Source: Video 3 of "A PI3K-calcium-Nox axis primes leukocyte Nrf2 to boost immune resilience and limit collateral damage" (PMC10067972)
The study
The authors study how Drosophila macrophages cope with reactive oxygen species, and test the role of the redox-sensitive transcription factor Nrf2, mostly in embryos and here in pupae.

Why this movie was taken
It follows macrophages in a live pupa, 18 h after puparium formation, dissected from its case, with a laser wound made in the wing epithelium. No gene is knocked down. Left panel: Nrf2-GFP (GFP-tagged Nrf2 protein, reporting its level and location) in greyscale. Right panel: the same field merged, Nrf2-GFP in green and macrophages in magenta (srp-mcherry); overlap looks white. The white asterisk in the first frame marks the wound. Each frame is a maximum projection of 21 confocal planes 2 µm apart. The clock runs from 00:00:00 to 02:30:00, apparently h:min:s, over 31 frames (so about 5 min apart); the exact delay after wounding is not stated. Scale bar 50 µm according to the caption.

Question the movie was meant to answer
Does the Nrf2-GFP signal in macrophages change after an epithelial wound, and if so, in which cells, where and when?

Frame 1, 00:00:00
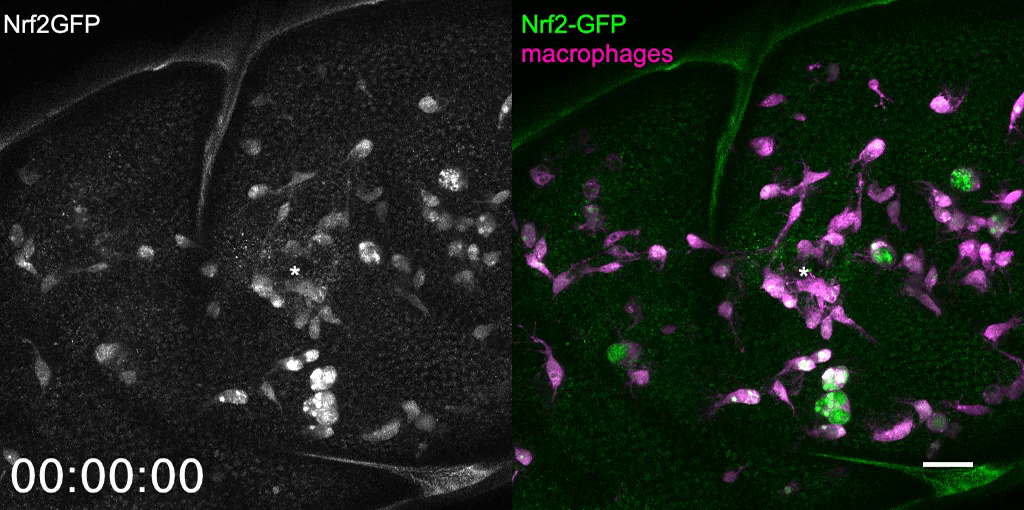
The pupal wing is a living epithelium bathed by hemolymph, in which macrophages (hemocytes, marked by srp-mCherry) roam and clear debris. In other work on fly wounds, damaged epithelium produces hydrogen peroxide (PMC3629559), and macrophages recruited there are exposed to this and to their own oxidative burst. Nrf2 is normally held in check by Keap1, which promotes its degradation. Oxidative stress relieves that control, so Nrf2 accumulates and switches on antioxidant and detoxifying genes. In mammalian cells this goes with entry into nuclei, but in several fly tissues Nrf2 (CncC) is already mostly nuclear (PMC3567155). The movie tests whether wounding raises Nrf2 in macrophages, and in which ones.

Recruitment is already under way: macrophages crowd around the wound, and several nearby are elongated with long protrusions, some reaching toward it. With no pre-wound frame, this is not an unstimulated baseline.

Nrf2-GFP is uneven. Most macrophages, including much of the wound cluster, carry weak to moderate signal, although a few at the cluster's edge are brighter. The epithelium is dim, with bright specks concentrated around the wound that may be damaged material. The strongest signal sits in large, rounded cells away from the wound, in clumps and around dark vacuole-like spaces. Some show little mCherry, so they may be debris-laden phagocytes or another cell type, and autofluorescence could contribute. High signal therefore does not yet track with wound contact, and nuclear location cannot be assigned confidently in this projection.

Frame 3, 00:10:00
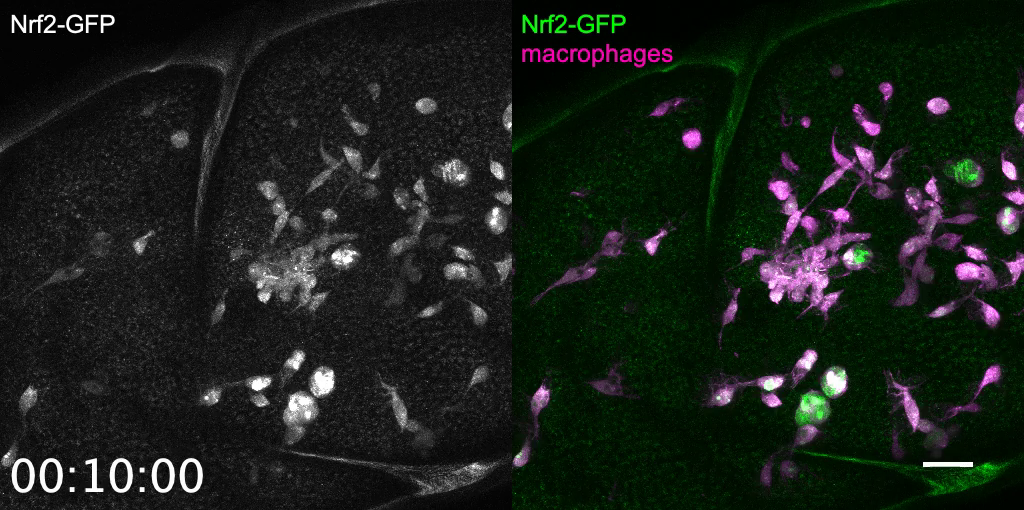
Macrophages are converging on the damaged epithelium and packing together. The gap they bordered at the start has been covered by a dense, interlocking cluster, with much of this done in the first 5 minutes. Cells in the cluster extend broad, ruffled edges and fine protrusions, and elongated macrophages link it to others nearby, consistent with continuing recruitment. Wound-derived hydrogen peroxide and damage signals probably drive this, with actin-based protrusion pulling cells in and readying them to engulf debris.

Nrf2-GFP shows no change particular to the wound. The cluster is somewhat brighter, but macrophages far from it brighten by a similar amount, about a quarter when cells of equal mCherry are compared. A field-wide response or an imaging change would both explain that. The brightest signal remains in the large, vacuolated cells, most of them away from the wound; one now sits against the cluster's edge. Migration has therefore outpaced any local Nrf2 response, as expected if Nrf2 protein needs time to accumulate. A few slender macrophages away from the wound hold compact bright bodies, already present at the start, which could be nuclei or phagosomes.

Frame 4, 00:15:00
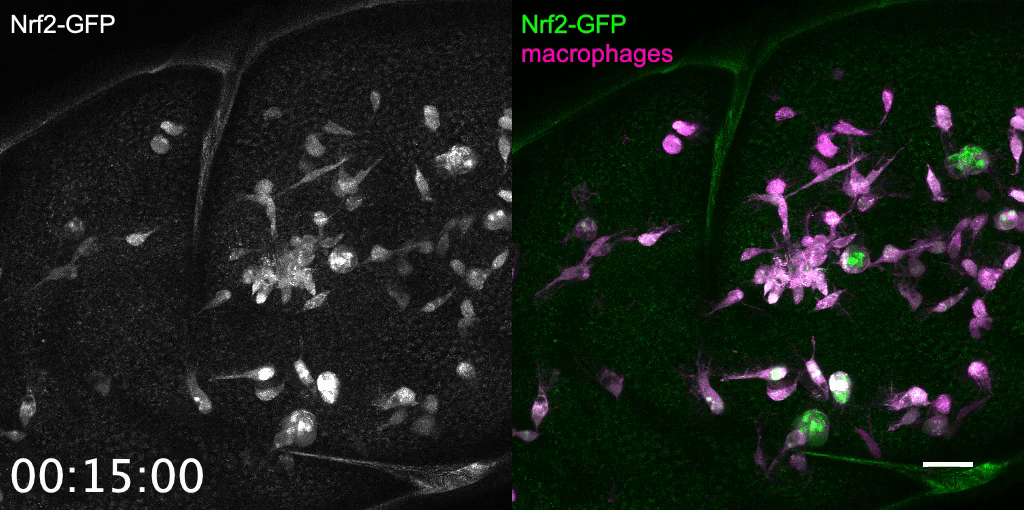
The macrophages at the wound are now consolidating more than gathering. The cluster has tightened into a rosette, with some cell bodies splayed outward like petals around a ruffled, textured centre, as if their leading ends were anchored on the damaged tissue. This would suit cells engulfing debris, though no uptake is resolved. Outside it, macrophages keep remodelling within five minutes: some stretch into long spindles, and cells on the side away from the vein now form a chain reaching the vacuolated cell at the cluster's edge. Not all point toward the wound, so some of this is probably ordinary patrolling.

Nrf2-GFP still shows no clear rise across the cluster; one cell at its margin is bright, but bright margin cells were there before. The vacuolated cells keep their strong, clumped signal. Two slender macrophages away from the wound carry smooth, compact bright bodies, which could be Nrf2-rich nuclei or ingested material.

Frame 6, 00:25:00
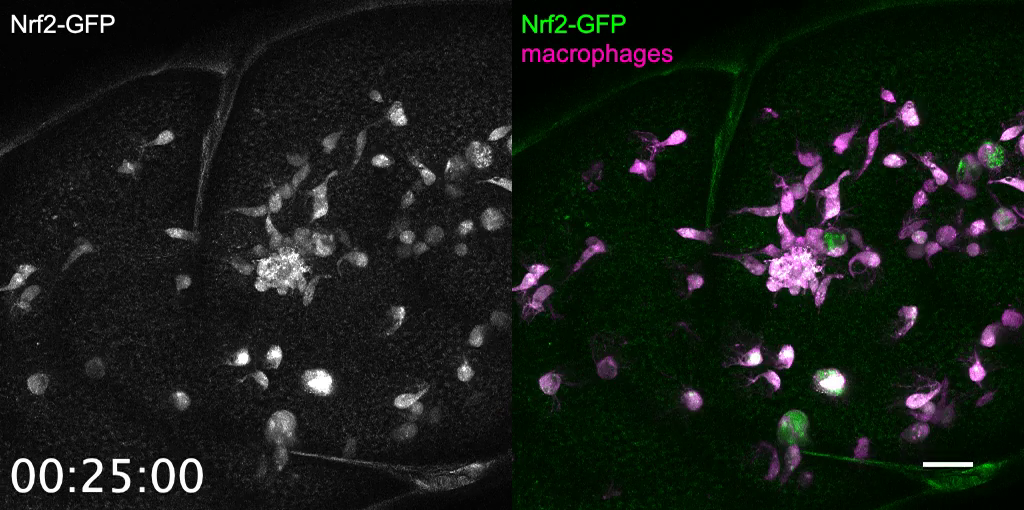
The wound macrophages have pulled together into a compact mass. Their outward-splayed bodies persisted at 20 minutes but were largely drawn in by 25, leaving a dense, heavily ruffled centre. This suggests strong contact with damaged tissue and probably active engulfment, although no uptake is resolved. Recruitment may continue from one side, where elongated macrophages form a loose stream toward the cluster. The chain to the vacuolated cell was transient: it has broken up, and several macrophages farther out have rounded, while that vacuolated cell remains at the cluster's edge.

Nrf2-GFP has made the cluster's core brighter and patchier since about 20 minutes, so this region now stands out. Most of that can be explained without a local Nrf2 response, because at equal mCherry the cluster is no richer in Nrf2-GFP than distant macrophages. Cells on both sides of the vein have gained roughly a third in Nrf2-GFP relative to mCherry since the start, which could be a tissue-wide response or an imaging change. The core's extra brightness therefore fits cells packing and stacking in the projection. The compact bright bodies persist as their host cells shorten, so they are lasting contents of those cells, still either nuclei or phagosomes.

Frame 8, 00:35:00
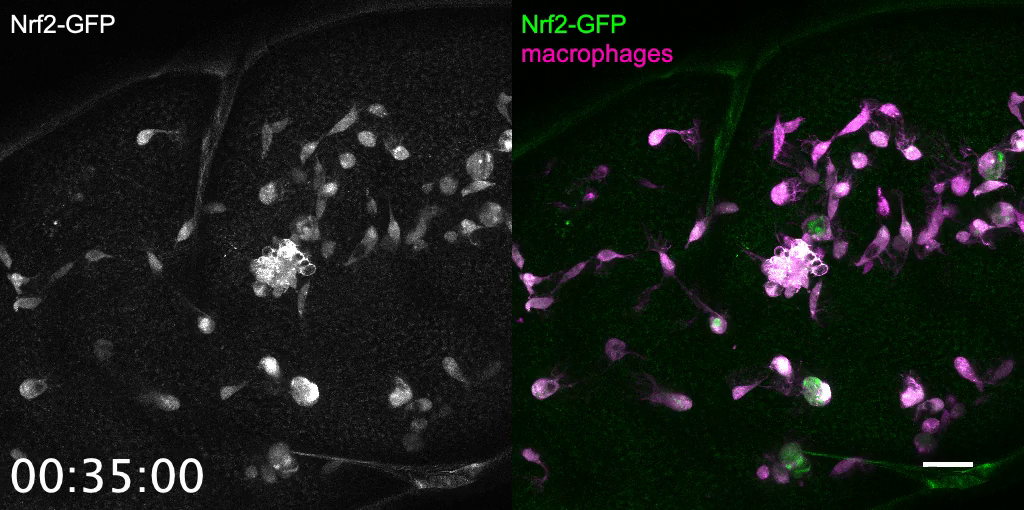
The macrophages packed on the wound now appear to be taking up or enclosing material. By 30 minutes, thin-walled rounded compartments with dark interiors lined the upper and outer edge of the cluster, and they are better defined at 35. Both mCherry and Nrf2-GFP outline them, suggesting macrophage cytoplasm wrapped around unlabelled contents. The larger ones are about 9 to 13 µm across, nearly as wide as a rounded macrophage, so they are probably phagosomes around large pieces of debris or single giant vacuoles. Swelling vacuoles in stressed macrophages would look similar.

The cluster remains compact, but many of the macrophages that lay against it have moved or shortened. The earlier stream has loosened into separate spindle-shaped cells, so net recruitment seems to be slowing.

Nrf2-GFP has strengthened in the cluster, making its core among the brightest areas, while macrophages elsewhere slip back from their earlier small rise. At equal mCherry the cluster now carries roughly a fifth more Nrf2-GFP than distant cells, the first excess specific to the wound. This fits Nrf2 beginning to accumulate there, although stacking still adds to the brightness. The bright rims fit cytoplasmic signal and do not show nuclear entry.

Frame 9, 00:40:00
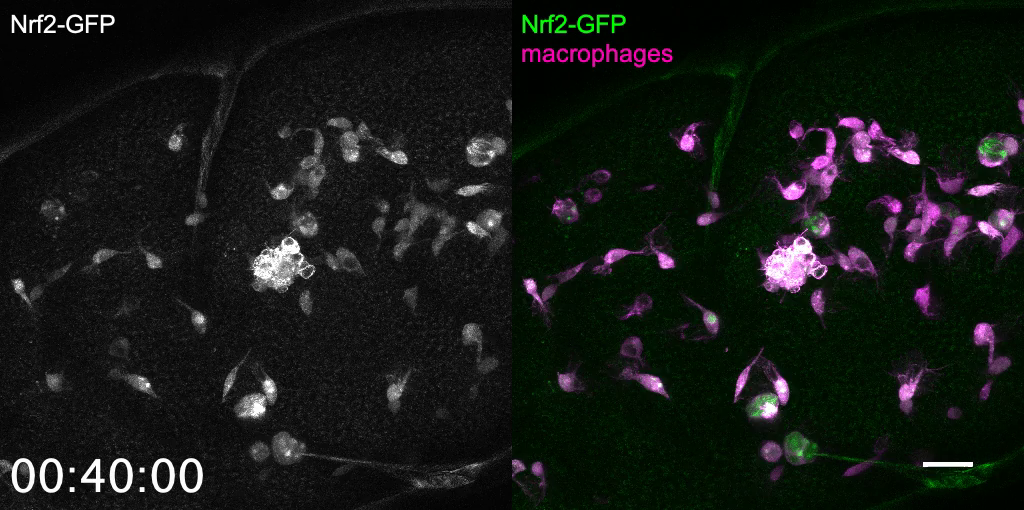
The macrophages on the wound are becoming more vacuolated and richer in Nrf2-GFP, with few new cells joining. Rounded, dark-centred compartments, previously along the upper and outer edge, now also appear at the lower margin, while the earlier ones persist. That persistence favours phagosomes or large vacuoles over passing membrane ruffles, although uptake itself is still unseen. Fine spikes project from the cluster, so its cells remain active at their edges.

Nrf2-GFP has risen again in the cluster, which is now the brightest structure in the field, while most other macrophages stay moderate. The overlap has also shifted toward white, suggesting that Nrf2 is rising relative to mCherry. This strengthens the case for accumulation in wound-exposed cells over stacking alone, although near-saturation limits the comparison. The signal still outlines vacuoles, and no nuclear entry is resolved.

Most neighbours remain apart from the wound, many regrouping among themselves. In the large vacuolated cells, Nrf2-GFP fills strand-like regions poor in mCherry, so ingested or autofluorescent material remains plausible there.

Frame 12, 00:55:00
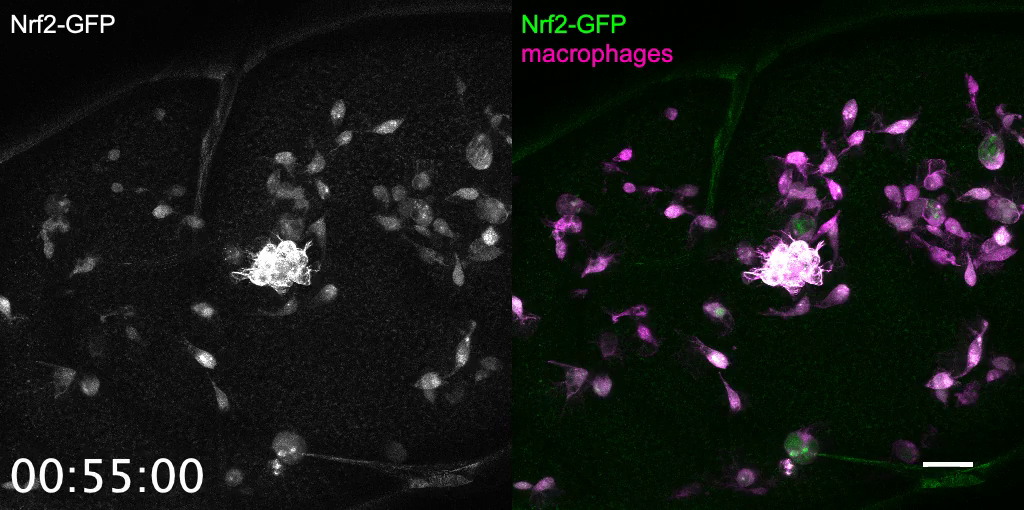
The macrophages on the wound have re-spread while their Nrf2-GFP keeps climbing. The rise has been steady from 40 to 55 minutes, without a single step. Their shape changed more abruptly: a short fringe on one side at 45 minutes became a set of stiff-looking processes around the mass by 50. By 55 minutes these are longer, especially on the side facing away from the crowded macrophages, and the cluster is broader. Renewed actin-based protrusion, to grip or probe damaged tissue, is the likely cause. Some dark-centred compartments persist at the margin, but most are now obscured by bright cytoplasm.

Nrf2-GFP is saturated in about a quarter of the mass. At equal mCherry it is some 40% richer there than in distant macrophages, while cells one or two away, including those lying against it, match the distant ones. This local contrast fits stabilisation of Nrf2 by oxidative stress during wound contact or engulfment. Much of the total brightness still comes from mCherry-dense, stacked cells, and autofluorescent debris could add signal. Nrf2-GFP fills even the thin processes, so much of it is cytoplasmic; nuclear entry remains unresolved. The vacuolated cell beside the cluster shows no parallel rise, so its early signal probably reflects something separate.

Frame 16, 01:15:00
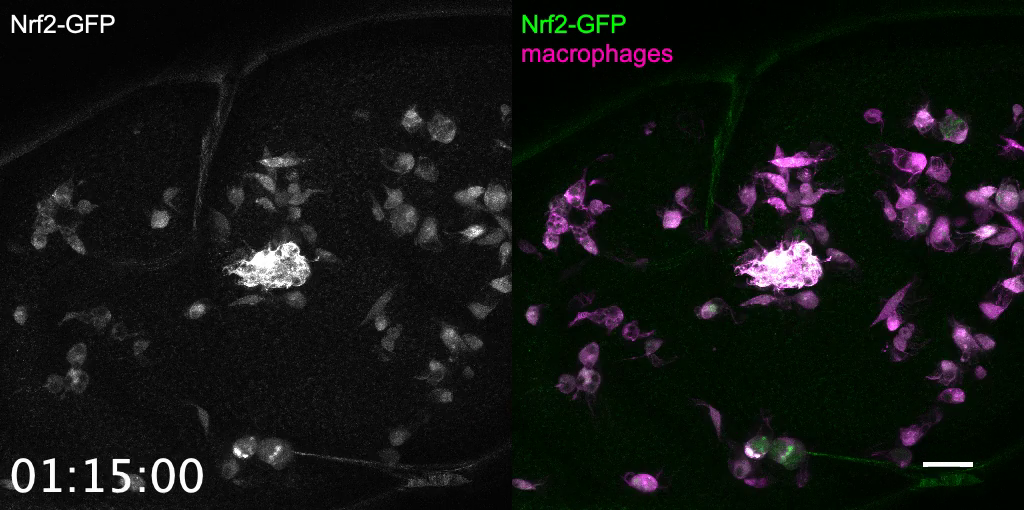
The macrophages on the wound hold their high Nrf2-GFP while becoming heavily vacuolated, which suggests a sustained stress response during debris handling. Dark-centred compartments were first clear along one flank, then spread through much of the cluster from about 65 minutes, outlined by both Nrf2-GFP and mCherry. They are most likely phagosomes or other large vacuoles, although stress-induced vacuolation remains possible. The earlier fringe of processes shortened and was partly rebuilt as the mass flattened and spread sideways, so its cells are still remodelling. A small spot rich in Nrf2-GFP but poor in mCherry shows through the mass at 65 to 70 minutes, within about 3 µm of the marked wound centre. It is probably debris at the wound.

Nrf2-GFP has plateaued, peaking at about 55 to 65 minutes, though saturation could hide a further rise, and the signal around the vacuoles is largely cytoplasmic. Nearby macrophages keep exchanging neighbours and dispersing without brightening, so proximity alone has not been enough. The vacuolated cell beside the cluster has faded or sunk from the imaged depth, further separating its signal from the wound response. Far from the wound, another rounded cell with a bright, clumped body now sits beside a vacuolated cell. That probably reflects ingested material.

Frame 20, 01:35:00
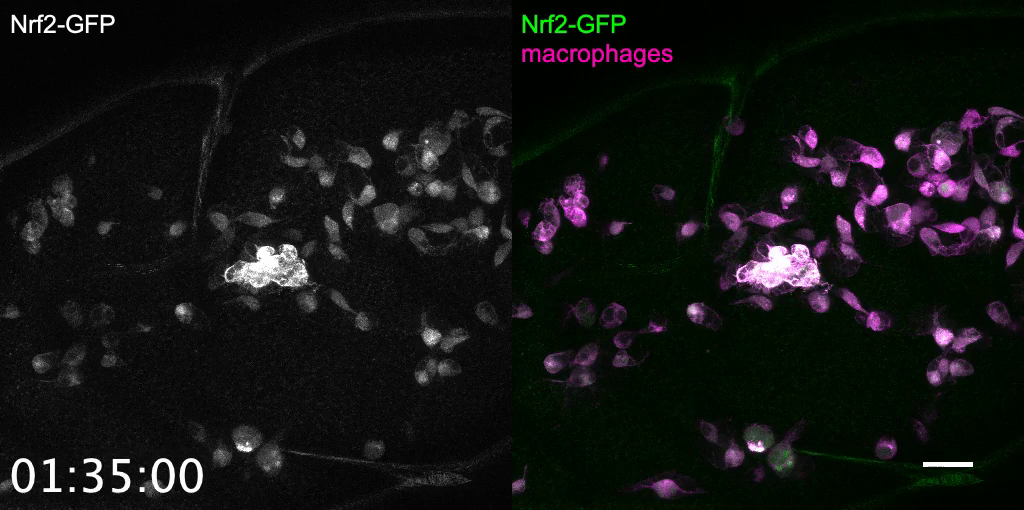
The macrophages on the wound keep their high Nrf2-GFP and are settling, while those around them rearrange without joining. The cluster's fine processes gradually withdraw, with a fan still present at 90 minutes, leaving a smoother outline of rounded lobes and dark-centred compartments by 95. This fits cells shifting from probing to holding and processing engulfed material, though digestion is not visible. In other pupal wings, macrophages stay at wounds for hours clearing necrotic debris (PMC6122984). The small spot rich in Nrf2-GFP but poor in mCherry is clearest at 80 minutes, in the same place near the wound centre, and is then largely covered by bright cytoplasm. It is probably wound debris and is not evidence of nuclear entry.

Macrophages between the wound and the far-side group spread broad, spiky lamellae at 80 minutes, form a loose band by 85, then partly disperse as that group becomes more crowded. Contacts between cells or fresh arrivals may drive this, rather than wound attraction alone. Their Nrf2-GFP stays moderate, even beside the cluster, so the sustained response remains restricted to the wound mass. At equal mCherry, below saturation, its Nrf2-GFP is essentially unchanged over these 20 minutes, so the plateau is holding.

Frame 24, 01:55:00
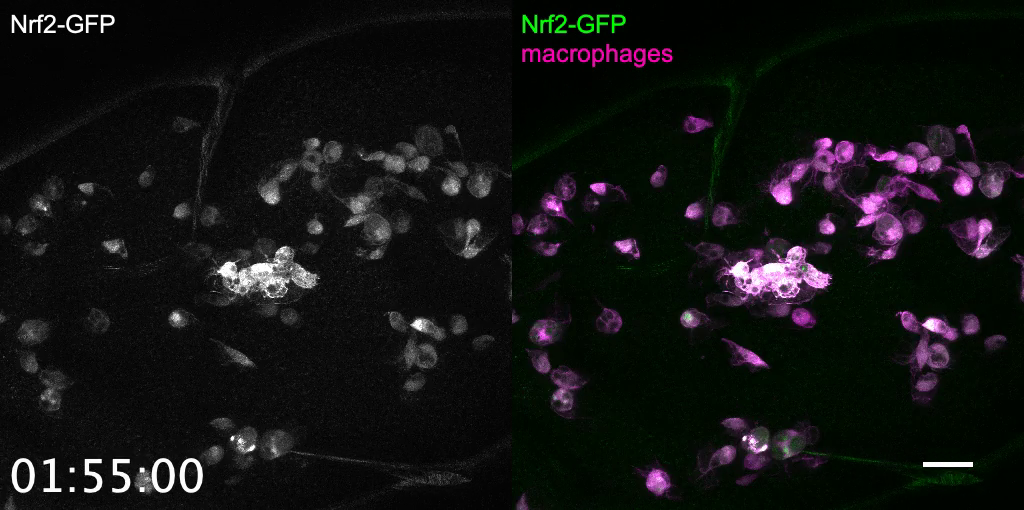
The macrophages on the wound are loosening and spreading again while keeping their high Nrf2-GFP. Spikes re-form by 100 to 110 minutes, so the earlier withdrawal was temporary. By 115 minutes the mass is longer and more open, its dark-centred compartments stand out, and a lobe at one end has spread into a fringed edge. Large phagosomes probably still fill these cells as they re-grip the tissue. Less of the cluster is saturated, but its summed Nrf2-GFP barely changes, so thinning of the stacked cells explains most of this.

The small body rich in Nrf2-GFP but poor in mCherry is plain again from 100 to 115 minutes. It stays put near the wound centre while the mass slides past it, so it is more likely immobile wound debris than cargo inside one moving macrophage.

Several macrophages gather beside the cluster around 105 minutes, then most move off without brightening, and a gap opens toward the crowded far-side group. Brief proximity therefore still appears insufficient. One macrophage in a distant group also keeps a bright patch, but its mCherry is equally intense, so a contracted or overlapping cell is likelier than an Nrf2 response.

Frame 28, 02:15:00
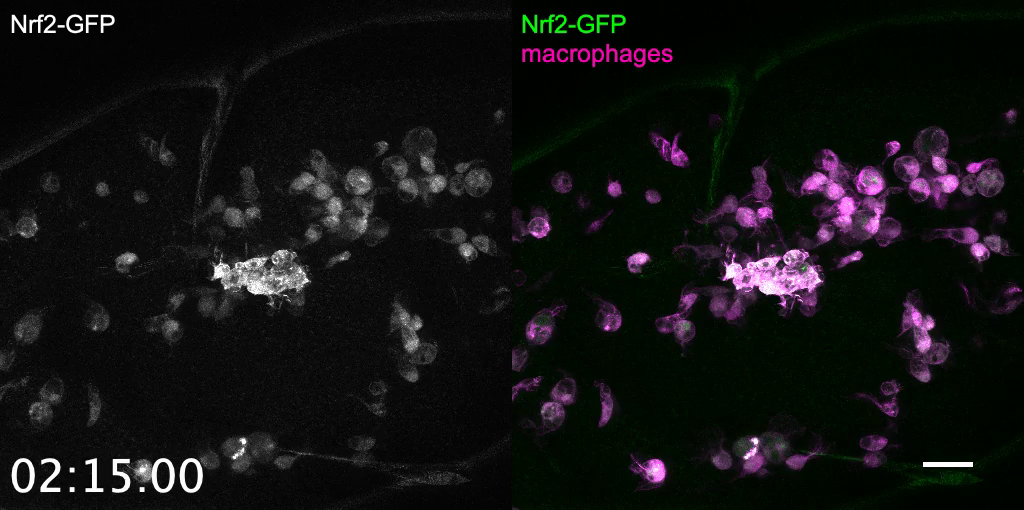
The macrophages on the wound hold their ground and keep their high Nrf2-GFP, so the stress response outlasts each change of shape. The mass stays about 100 µm long with little change in area from 115 to 135 minutes. The splayed lobe has drawn back in by 120 minutes, and dark-centred compartments persist, with one rounded lobe holding several small ones. Some are harder to see where the cells overlap, so their contents cannot be said to shrink. Short spikes persist and lengthen along the margins by 135 minutes, so the cells still probe or grip the tissue. The small body poor in mCherry stays in place near the wound centre.

A large, dim, vacuolated cell with clumped GFP signal shows beside the mass at 115 to 125 minutes, then fades from view. It is probably the one seen there earlier, which would have moved in depth. Even after so long next to the wound mass, it has not brightened.

Macrophages near the vein tip and along the opposite flank also come close to the cluster without brightening. The far-side group changes from spread, trailing cells into rounded, packed ones, at moderate Nrf2-GFP. The bright patch in the distant group fades in both markers as its cells rearrange, as expected of overlapping cells. In the vacuolated phagocyte near the lower vein, bright granules shift around the cell, favouring ingested material over a nucleus.

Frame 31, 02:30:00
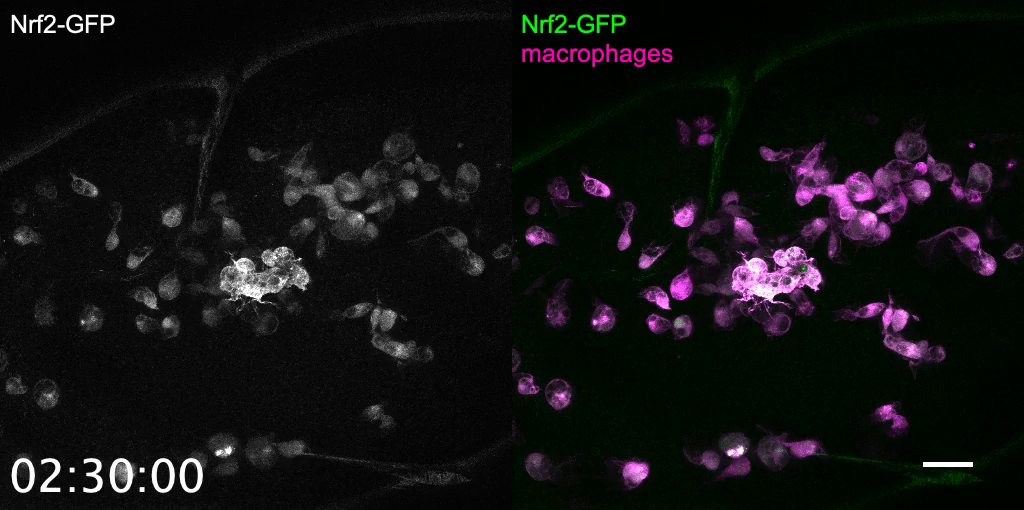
The macrophages on the wound end the movie still rich in Nrf2-GFP and packed with vacuoles. The mass opens into lobes by 150 minutes with little change in its overall size, exposing a row of dark-centred compartments through its middle. Processes along the lower margin lengthen and branch, so these cells still grip or probe the tissue.

A pale macrophage spreads a thin fan beneath the cluster at 140 to 145 minutes, then a rounded cell lies there, still dim. Cells in the opposite flank group stretch toward the wound without reaching it, so some attraction may persist.

Overall, Nrf2-GFP rises after recruitment, mainly between 25 and 55 minutes, and only in the wound mass. It has since slipped by about a quarter, and saturation has almost gone, but distant macrophages have dimmed a little too. At equal mCherry the mass is still about a third richer in Nrf2-GFP than distant cells, compared with roughly 40% at the peak. Bleaching, thinning and a slowly waning response could all contribute. The pattern fits oxidative stabilisation of Nrf2 through sustained contact or engulfment, although stacking limits measurement and nuclear entry remains unresolved. Bright granules in the distant phagocyte keep rearranging, as expected of ingested material.

